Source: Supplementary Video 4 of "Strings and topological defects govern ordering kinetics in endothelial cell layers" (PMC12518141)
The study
The authors expose confluent layers of primary human aortic endothelial cells (HAOECs) to constant shear flow (15 to 20 dyn/cm²) in a channel, image several millimetres of the layer for up to 64 h, and compare cell orientation with an active nematic model.

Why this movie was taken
It maps local cell orientation relative to the flow axis (horizontal; left to right in the paper's Video 1). Phase contrast is overlaid with computed analysis. Brown (Domain 1) and blue (Domain 2) mark directors tilted to opposite sides of the flow axis; short black lines are the local director. Orange-red dots are +1/2 and light blue dots -1/2 nematic defects. Lines between domains ("strings"): green where orientation passes through parallel to flow, red where it passes through perpendicular. Left, full field (scale bar 1 mm); right, zoom of the dashed box (100 µm). Images were acquired every 20 min; the printed clock runs 0 to 64 h; the interval between movie frames is not stated.

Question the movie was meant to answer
How do the domains, the defects and the red and green lines change in number, shape and position over time under flow?

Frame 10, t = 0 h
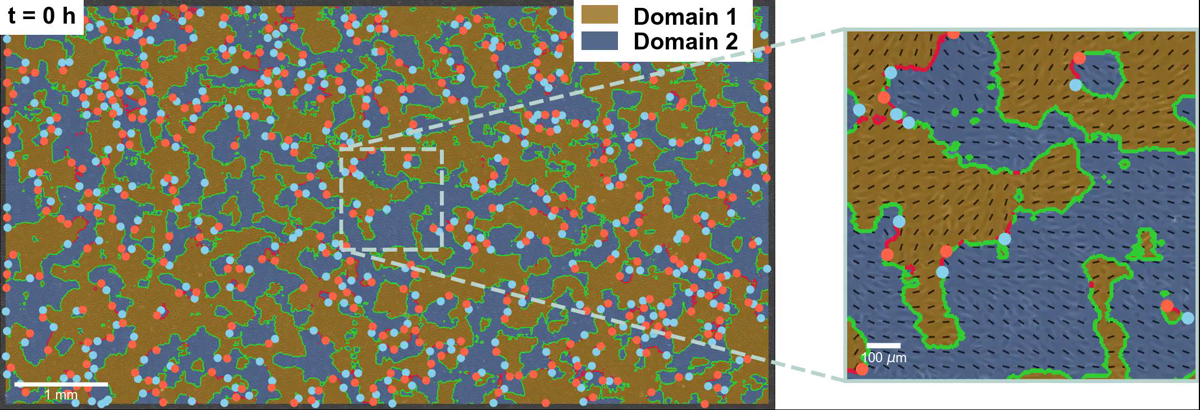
Aortic endothelial cells line the artery as a single sheet, joined by cadherin-based junctions. In other work, they sense shear through junctional complexes (PECAM-1, VE-cadherin, VEGFR2) and mechanosensitive channels, then reorganise stress fibres, microtubules and polarity over many hours to elongate along the flow. Neighbours also tend to align with each other, so the sheet behaves like a nematic, and the cells' contractility and crawling make it active. Shear favours the flow axis but leaves two opposite tilts available, so the experiment asks how cells settle that choice and remove the mismatches between neighbourhoods.

At 0 h the layer has local order but little long-range order. Cells agree over roughly hundreds of micrometres, forming an interlocking patchwork of both tilts, with hundreds of +1/2 and −1/2 defects, where no single orientation fits the surrounding cells. Most boundaries already pass through parallel, and many directors in the close-up lie within some tens of degrees of the flow axis. An unbiased layer should have comparable lengths of both string types, so these cells probably already have some bias, perhaps from early flow or the channel. The perpendicular strings are short and often end at defects; one joins a close +1/2 and −1/2 pair around a small Domain 1 islet. Cells beside another such string stand steeply across the flow.

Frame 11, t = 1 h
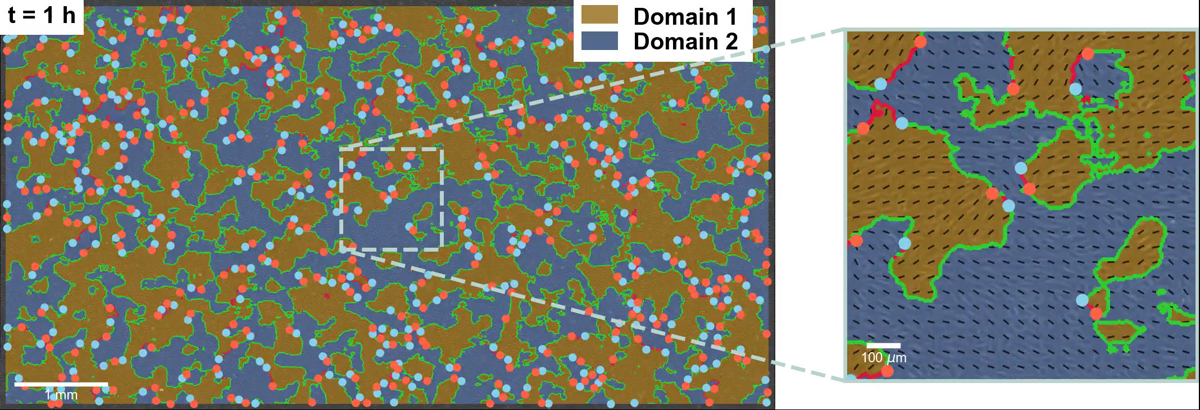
The cells are rearranging their local alignment more than they are coarsening it: the patchwork stays fine-grained, and defect numbers look at most slightly lower. In the close-up, one neck of Domain 1 cells breaks. Domain 2 cells now run through the gap with defect pairs beside it, while the cut-off Domain 1 patch begins joining its neighbour through a tangle of parallel strings. Boundaries shift by 100 µm or more in an hour, probably too fast for cells to carry them by crawling. More likely, cells near the flow axis rotate a few degrees and change tilt sign, so parallel strings can move or fragment cheaply.

Clearing a perpendicular string takes larger turns. The close pair around the small islet is gone, probably by annihilation, with only small parallel-bounded patches there now. Another +1/2 and −1/2 pair persists around a Domain 2 islet, still linked by a perpendicular string, and a new pair has appeared beside the fragmented Domain 1 strip. Defects thus seem to be both created and lost.

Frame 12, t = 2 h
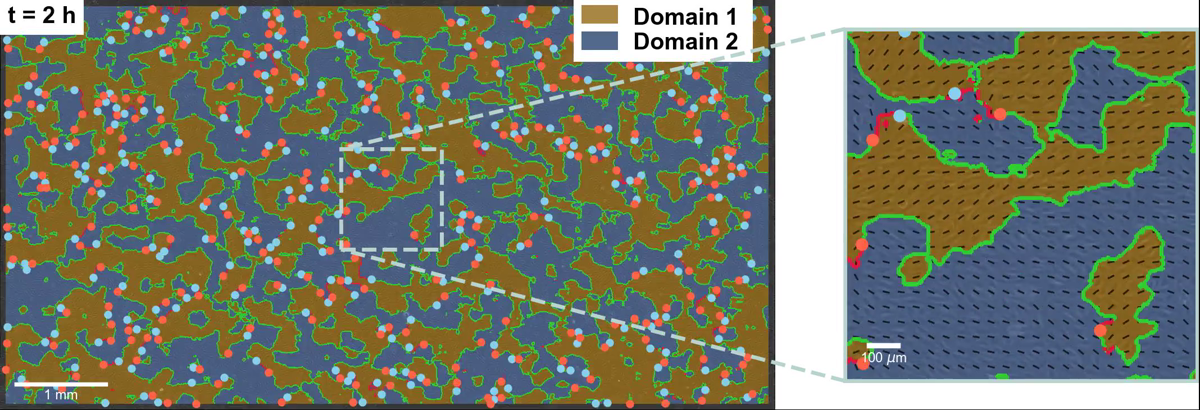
The cells are now removing mismatches faster than they make new ones: the layer has visibly fewer defects than at 1 h, though the patchwork is still fine-grained. In the close-up, the broken Domain 1 neck has rejoined. Both defect pairs beside it are gone, and a continuous Domain 1 band bounded by parallel strings spans the gap. The break was therefore a reversible fluctuation, as expected if cells near the flow axis need only small rotations to switch tilt.

The pair at the upper Domain 2 islet has also disappeared with its perpendicular string, leaving only parallel boundary. Most likely the +1/2 and −1/2 annihilated as the steep cells between them turned toward their neighbours, helped by shear and perhaps by contractile stresses. Removal is not uniform: near the upstream edge (if flow runs left to right) defects remain densely clustered, and perpendicular strings still link pairs at the close-up's upper left. Cells there probably still hold conflicting, steep orientations.

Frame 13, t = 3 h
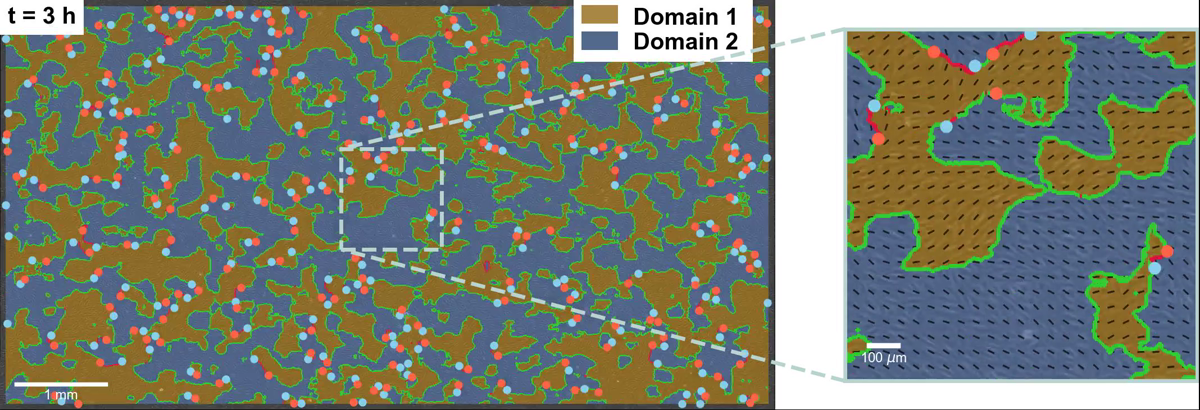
The cells keep settling local conflicts, and the layer again has fewer defects than an hour earlier. In the downstream half (if flow runs left to right), several tight groups of +1/2 and −1/2 have dwindled to one or two pairs. Opposite defects probably annihilate as the steep cells between them rotate. Many tiny fragments have also gone, leaving smoother, somewhat larger domains. Loss is still uneven: a new cluster has appeared near the downstream edge, either nucleated there or moved in from outside the field.

In the close-up, the Domain 1 band has narrowed to a point as the Domain 2 islet above opened into its surroundings, so its rejoining at 2 h was not lasting. Its parallel boundaries remain easy to move. The lower-right patch lost its +1/2 and its perpendicular string, while a new linked pair sits on its far side. At the top, extra pairs now accompany perpendicular strings, so steep misalignment persists or is being renewed there.

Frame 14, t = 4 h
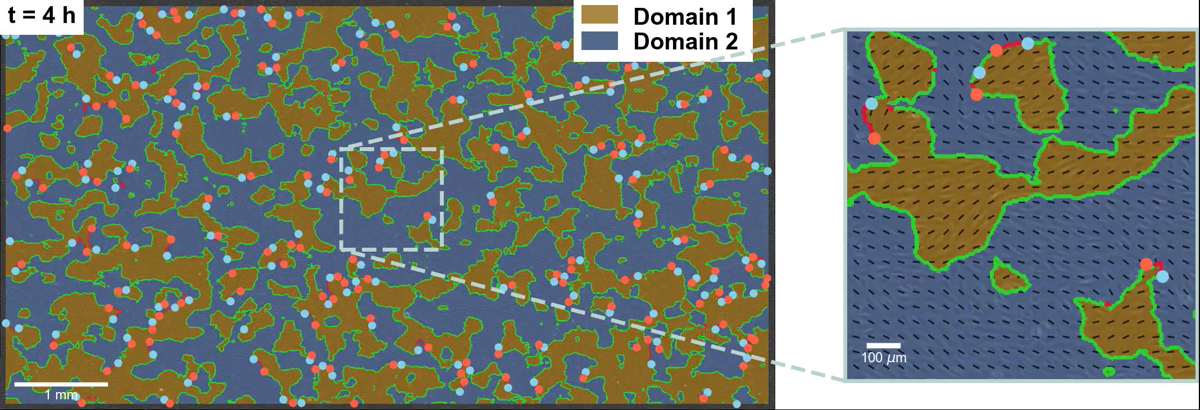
The cells continue to lose defects, about a quarter of them in this hour, and the dense groups of earlier hours thin across the upstream and middle parts of the sheet. Toward the downstream edge the gain is only about half as large, because new pairs still appear: in the downstream half, one now sits on a Domain 1 patch that has just separated from a larger block. Annihilation thus probably outpaces nucleation clearly over most of the layer, and only modestly near that edge.

In the close-up, Domain 2 cells now run through the top of the upper Domain 1 area, splitting it into two patches, and one defect pair is gone. Below, Domain 1 again bridges to its neighbour, so the narrowing at 3 h was another reversible fluctuation of parallel boundaries. By contrast, the pair at the left edge has barely moved and keeps its perpendicular string. The cells along it probably remain locked between neighbours that would turn them in opposite directions, and shear has not yet broken that tie.

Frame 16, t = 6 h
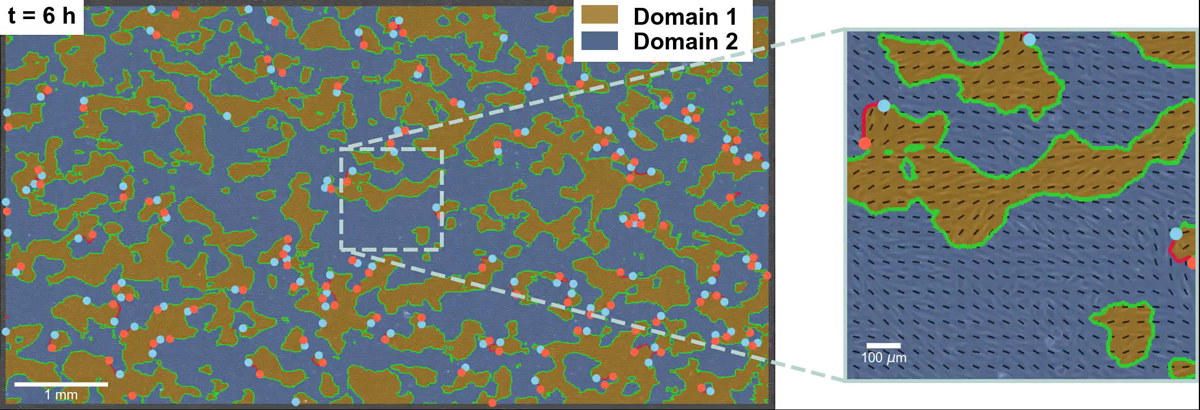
The cells continue to align locally across most of the sheet, and defects are clearly fewer than at 4 h, especially in the upstream half (if flow runs left to right). There, a tight group of linked defects has dwindled to one pair with a short perpendicular string, though a new cluster has appeared inside a nearby Domain 1 block. Annihilation still seems to outpace nucleation.

In the close-up, domains bounded only by parallel strings reshape most freely. A small Domain 1 islet shrinks and vanishes, its cells probably rotating slightly past the flow axis to match their neighbours, while the two upper patches rejoin, so their split at 4 h was reversible. The lower-right patch has separated from the block below and now lacks defects. Its pair either moved about 100 µm to the small fragment at the edge or was replaced there; cells beside that fragment stand steeply. The left-edge pair and its perpendicular string persist, so shear has not yet turned those cells.

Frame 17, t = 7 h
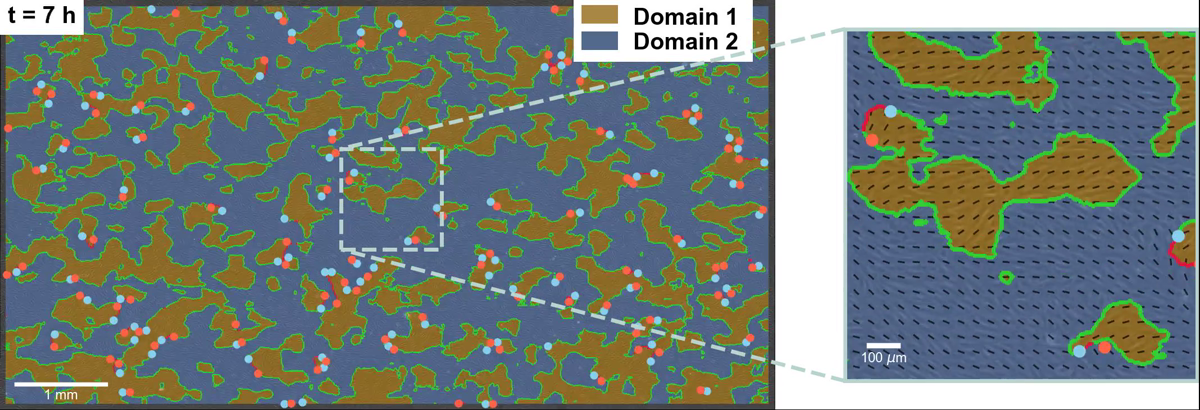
The cells in the downstream half (if flow runs left to right) clear several mismatches this hour, and the whole layer has fewer defects than at 6 h. A knot of three +1/2 and three −1/2 at the tip of a Domain 1 area is gone, leaving a smooth parallel boundary, and two crowded groups near the downstream edge are each reduced to a single pair. Tightly packed opposite charges probably annihilate readily because only a few steep cells separate them. Nucleation continues, however, with a fresh pair on a nearby Domain 1 block.

In the close-up, the Domain 1 band breaks near its downstream end as Domain 2 cells open a gap, and a new pair with a short perpendicular string appears on the lower-right patch. The left-edge pair persists. Domain 2 now forms the more continuous background; symmetric shear should not favour either tilt, so this may be chance, slight channel misalignment or intrinsic cell handedness.

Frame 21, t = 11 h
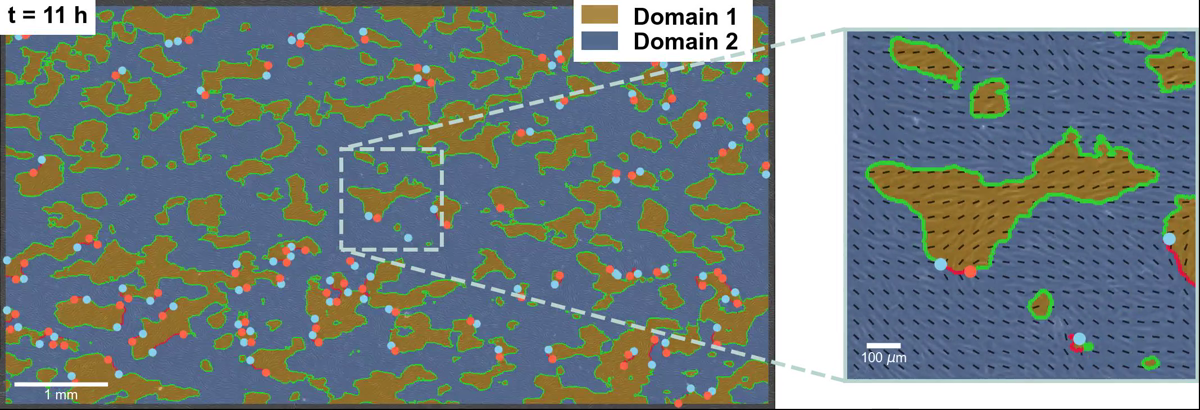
Domain 2 cells are taking over the middle and upper parts of the sheet, and Domain 1's share of the layer falls from about 32% to 27%. Domain 1 there breaks into separate islets as its cells probably rotate past the flow axis to match their neighbours. Defects fall from about 190 to 140 by 10 h, then edge up to about 160 by 11 h. More than half now lie in the lower third, where both tilts are still well mixed and conflicts are therefore likelier.

In the close-up, the stubborn left-edge pair is finally lost: its Domain 1 islet shrank around it by 8 h, and islet, pair and perpendicular string were gone by 9 h. Probably too few cells remained to hold the steep orientation, so the pair annihilated. The upper patches shrank and separated, and the lower-right patch dwindled to fragments over several hours. The central Domain 1 area persists in a changed shape.

Nucleation continues: at 11 h a new pair with a perpendicular string sits on that area's lower tip. Downstream, a group of two +1/2 and two −1/2 fell to one pair by 10 h.

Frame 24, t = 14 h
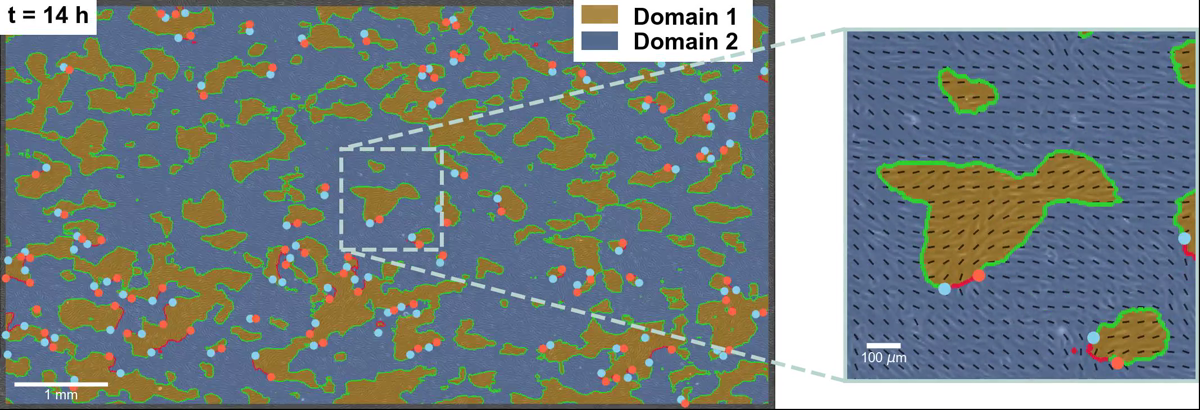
The sheet's net clearing of defects has stopped: cells keep exchanging mismatches, and the total, about 175, is some 10% above 11 h. The lower third stays crowded but gains none. The new pairs appear mainly across the middle of the sheet and in its upper upstream part (if flow runs left to right). Nucleation there now seems slightly to outpace annihilation. Domain 1's share has also stopped shrinking, at about a quarter of the layer, so the choice of tilt has settled before the conflicts have.

The close-up shows both outcomes. Islets bounded only by parallel strings shrink, merge or vanish, probably as their cells rotate slightly past the flow axis. At lower right, however, a tiny defect-bearing spot at 11 h grows into a Domain 1 patch about 200 µm across. Its pair sits where the perpendicular and parallel strings meet, so cells cross over steeply on one side and gently on the other. Probably a steep local disturbance recruited neighbours into the opposite tilt.

The pair on the central area's lower tip also survives with its perpendicular string. Steep conflicts thus outlast the easily reshaped parallel boundaries, here for at least three hours.

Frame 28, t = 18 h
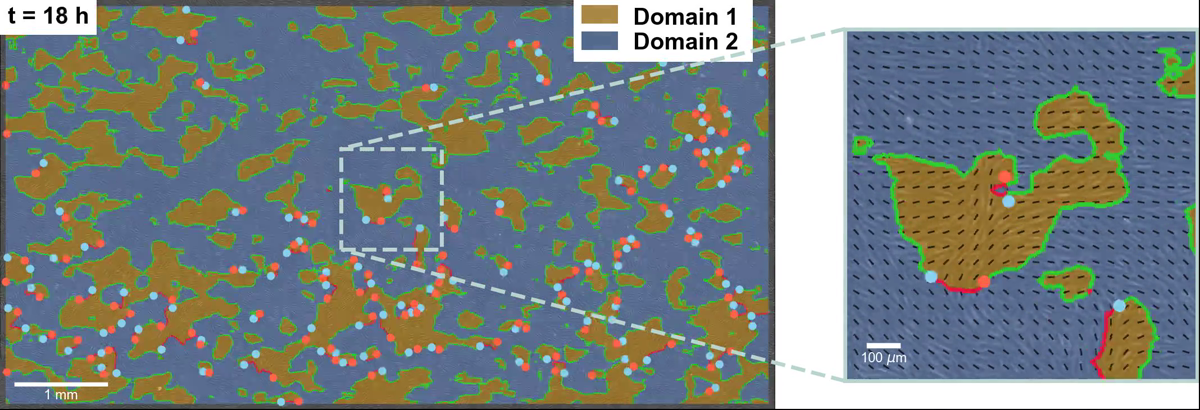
The cells are now making mismatches faster than they remove them: defects rise from about 175 at 14 h to more than 220, concentrated in the lower third and in a denser cluster near the downstream edge (if flow runs left to right). Domain 1 still holds about a quarter of the layer, so the gain comes from steeper conflicts along existing patches and not from a spread of one tilt.

At the close-up's lower right, neighbouring defects swap partners. A second pair appeared on a fragment just below the patch by 16 h. By 18 h patch and fragment have joined, and only the outer −1/2 and +1/2 remain, about 380 µm apart. The facing +1/2 and −1/2 probably annihilated, so two defects were lost, yet the survivors are now farther apart and a long perpendicular string runs along the patch.

Domain 2 cells also indented the central Domain 1 area by 16 h, and a new pair with a perpendicular string formed in that notch by 17 h, perhaps as local stresses bent the alignment steeply. The area's lower pair has now lasted seven hours and is somewhat wider apart, so shear alone has not yet turned those cells.

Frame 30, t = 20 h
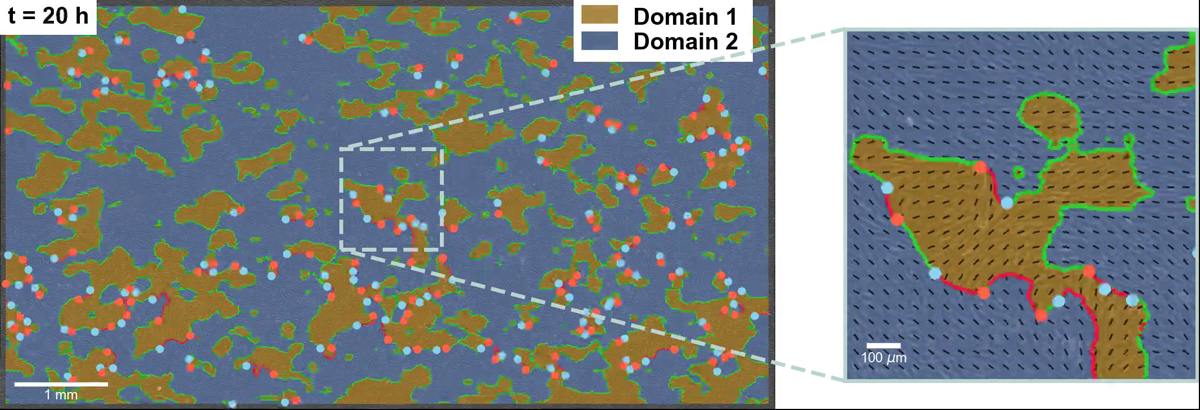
The cells keep making mismatches faster than they remove them, and the total passes 240. The gain is clearest in the upper upstream sheet (if flow runs left to right), where a few defects at 18 h become a crowded cluster by 20 h. In the companion orientation map of this layer, the share tilted more than 45° from the flow has nearly doubled since 10 h, from 6% to 11%, so cells are turning away from the flow axis as conflicts multiply.

In the close-up, the lower islet and patch fuse into a Domain 1 arm that reaches the central area by 19 h. Around the join, much of the boundary becomes perpendicular and several defects appear. Directors on both sides are steep there, roughly 45° to flow, so turning through perpendicular takes little more rotation than turning through parallel. Small fluctuations could therefore switch the string type and nucleate pairs. Contractile or crawling stresses may be holding cells that far off the flow axis.

The notch pair vanished by 19 h, but another stood there at 20 h with a longer string. A new left-edge pair lasts and spreads apart, while the lower pair reaches nine hours.

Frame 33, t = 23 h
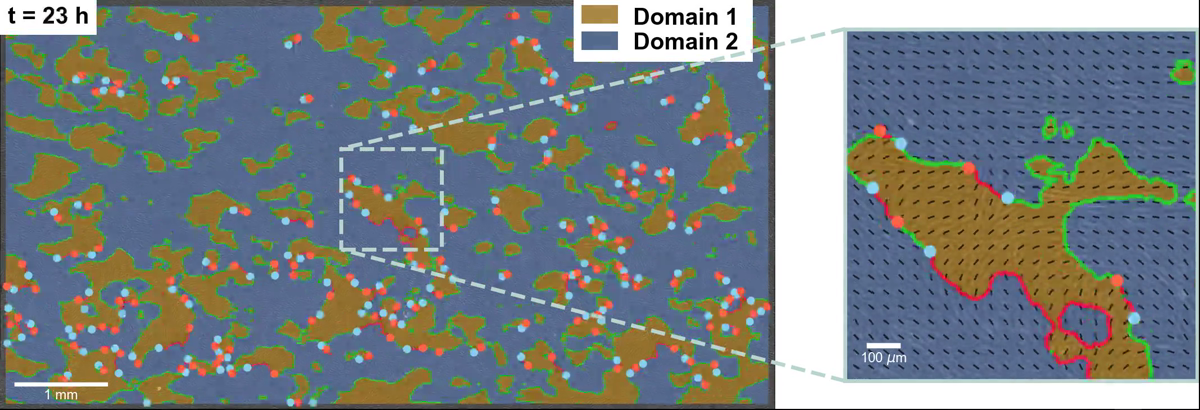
The cells are redistributing their mismatches and still adding a few: the total rises from about 240 to 265. In the lower upstream sheet (if flow runs left to right), one pair at 20 h becomes about a dozen linked defects around small Domain 1 fragments by 23 h, while the upper cluster near the downstream edge, still crowded at 22 h, dwindles to a few.

In the close-up, losing defects does not mean aligning with flow. The long-lived lower pair loses its +1/2 by 21 h, probably by annihilation with a neighbouring −1/2, and most of the knot goes too. What remains is a continuous perpendicular string along Domain 1's underside, plus a defect-free perpendicular loop around a Domain 2 islet, which closed by 21 h, opened at 22 h and closed again. Cells here have become compatible by all crossing over steeply, so shear still has not won locally. The notch and left-edge pairs persist.

Parallel boundaries remain labile: the upper islet shrinks to fragments, and a Domain 1 finger extends downstream by 22 h, then retracts.

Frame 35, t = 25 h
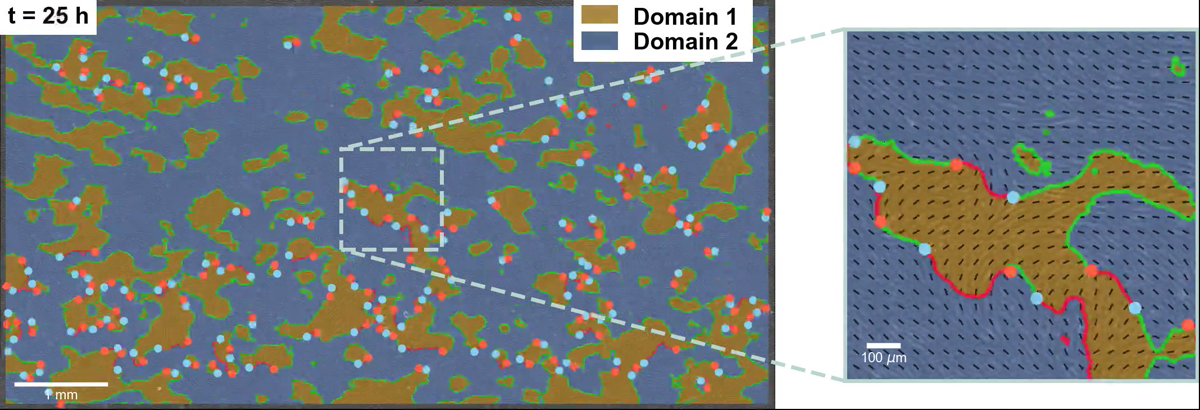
The cells along Domain 1's underside begin to break the continuous steep crossing left at 23 h. By 24 h a new +1/2 and −1/2 pair interrupts the perpendicular string, and between them cells cross over parallel to flow. The gap is still there at 25 h, about 100 µm wide. Pair creation can thus open a route toward the flow axis, and if the pair spreads apart, parallel crossing would replace the steep one. So far it has hardly widened.

Nearby, the perpendicular loop opens by 24 h, and the Domain 1 lobe beside it is reduced to a speck by 25 h. Its cells probably turned through the steep orientation into Domain 2, without needing defects. The pair on Domain 1's upper edge instead moves apart to nearly 200 µm, lengthening its perpendicular string.

Across the sheet, conflicts still mostly relocate: defects multiply in the upper upstream cluster (if flow runs left to right) and thin in the lower downstream part.

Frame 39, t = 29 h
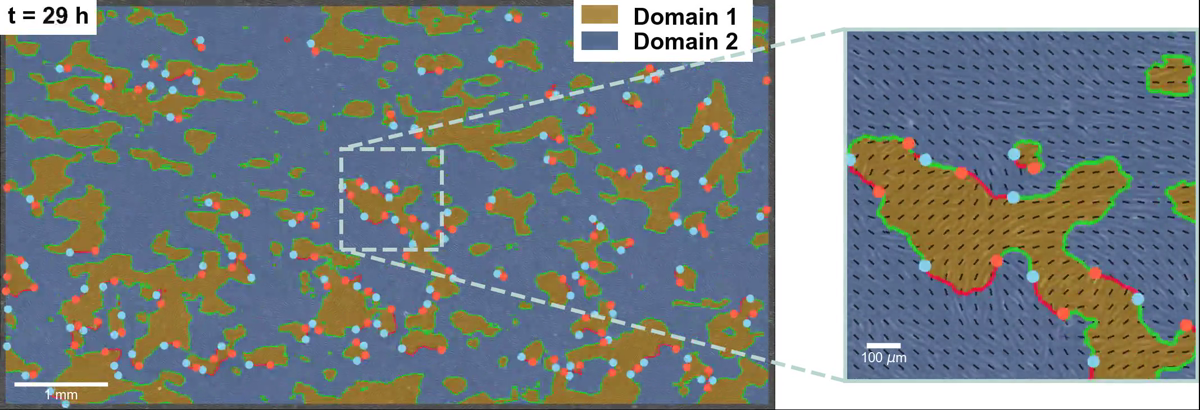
The cells have resumed net clearing: defects fall from about 265 at 25 h to 215, mostly in the lower upstream sheet (if flow runs left to right). The upper upstream cluster still holds nearly as many as before, so clearing is again uneven.

In the close-up, the steep crossing under Domain 1 breaks up further. The first parallel gap stays about 100 µm wide, but a second +1/2 and −1/2 pair opens nearby by 26 h and widens from about 100 to 165–180 µm by 28–29 h. Cells between this pair now cross over along the flow, leaving only short perpendicular segments, which supports pair separation as a route toward the flow axis. Shear probably favours that separation, though contractile stresses could contribute.

The route also runs in reverse. At the left edge, two inner defects vanish by 26 h, leaving a longer perpendicular string, and by 29 h new pairs appear along Domain 1's upper edge and on a small islet beside steep cells. Meanwhile, Domain 1's parallel-bounded downstream arm breaks by 28 h without defects.

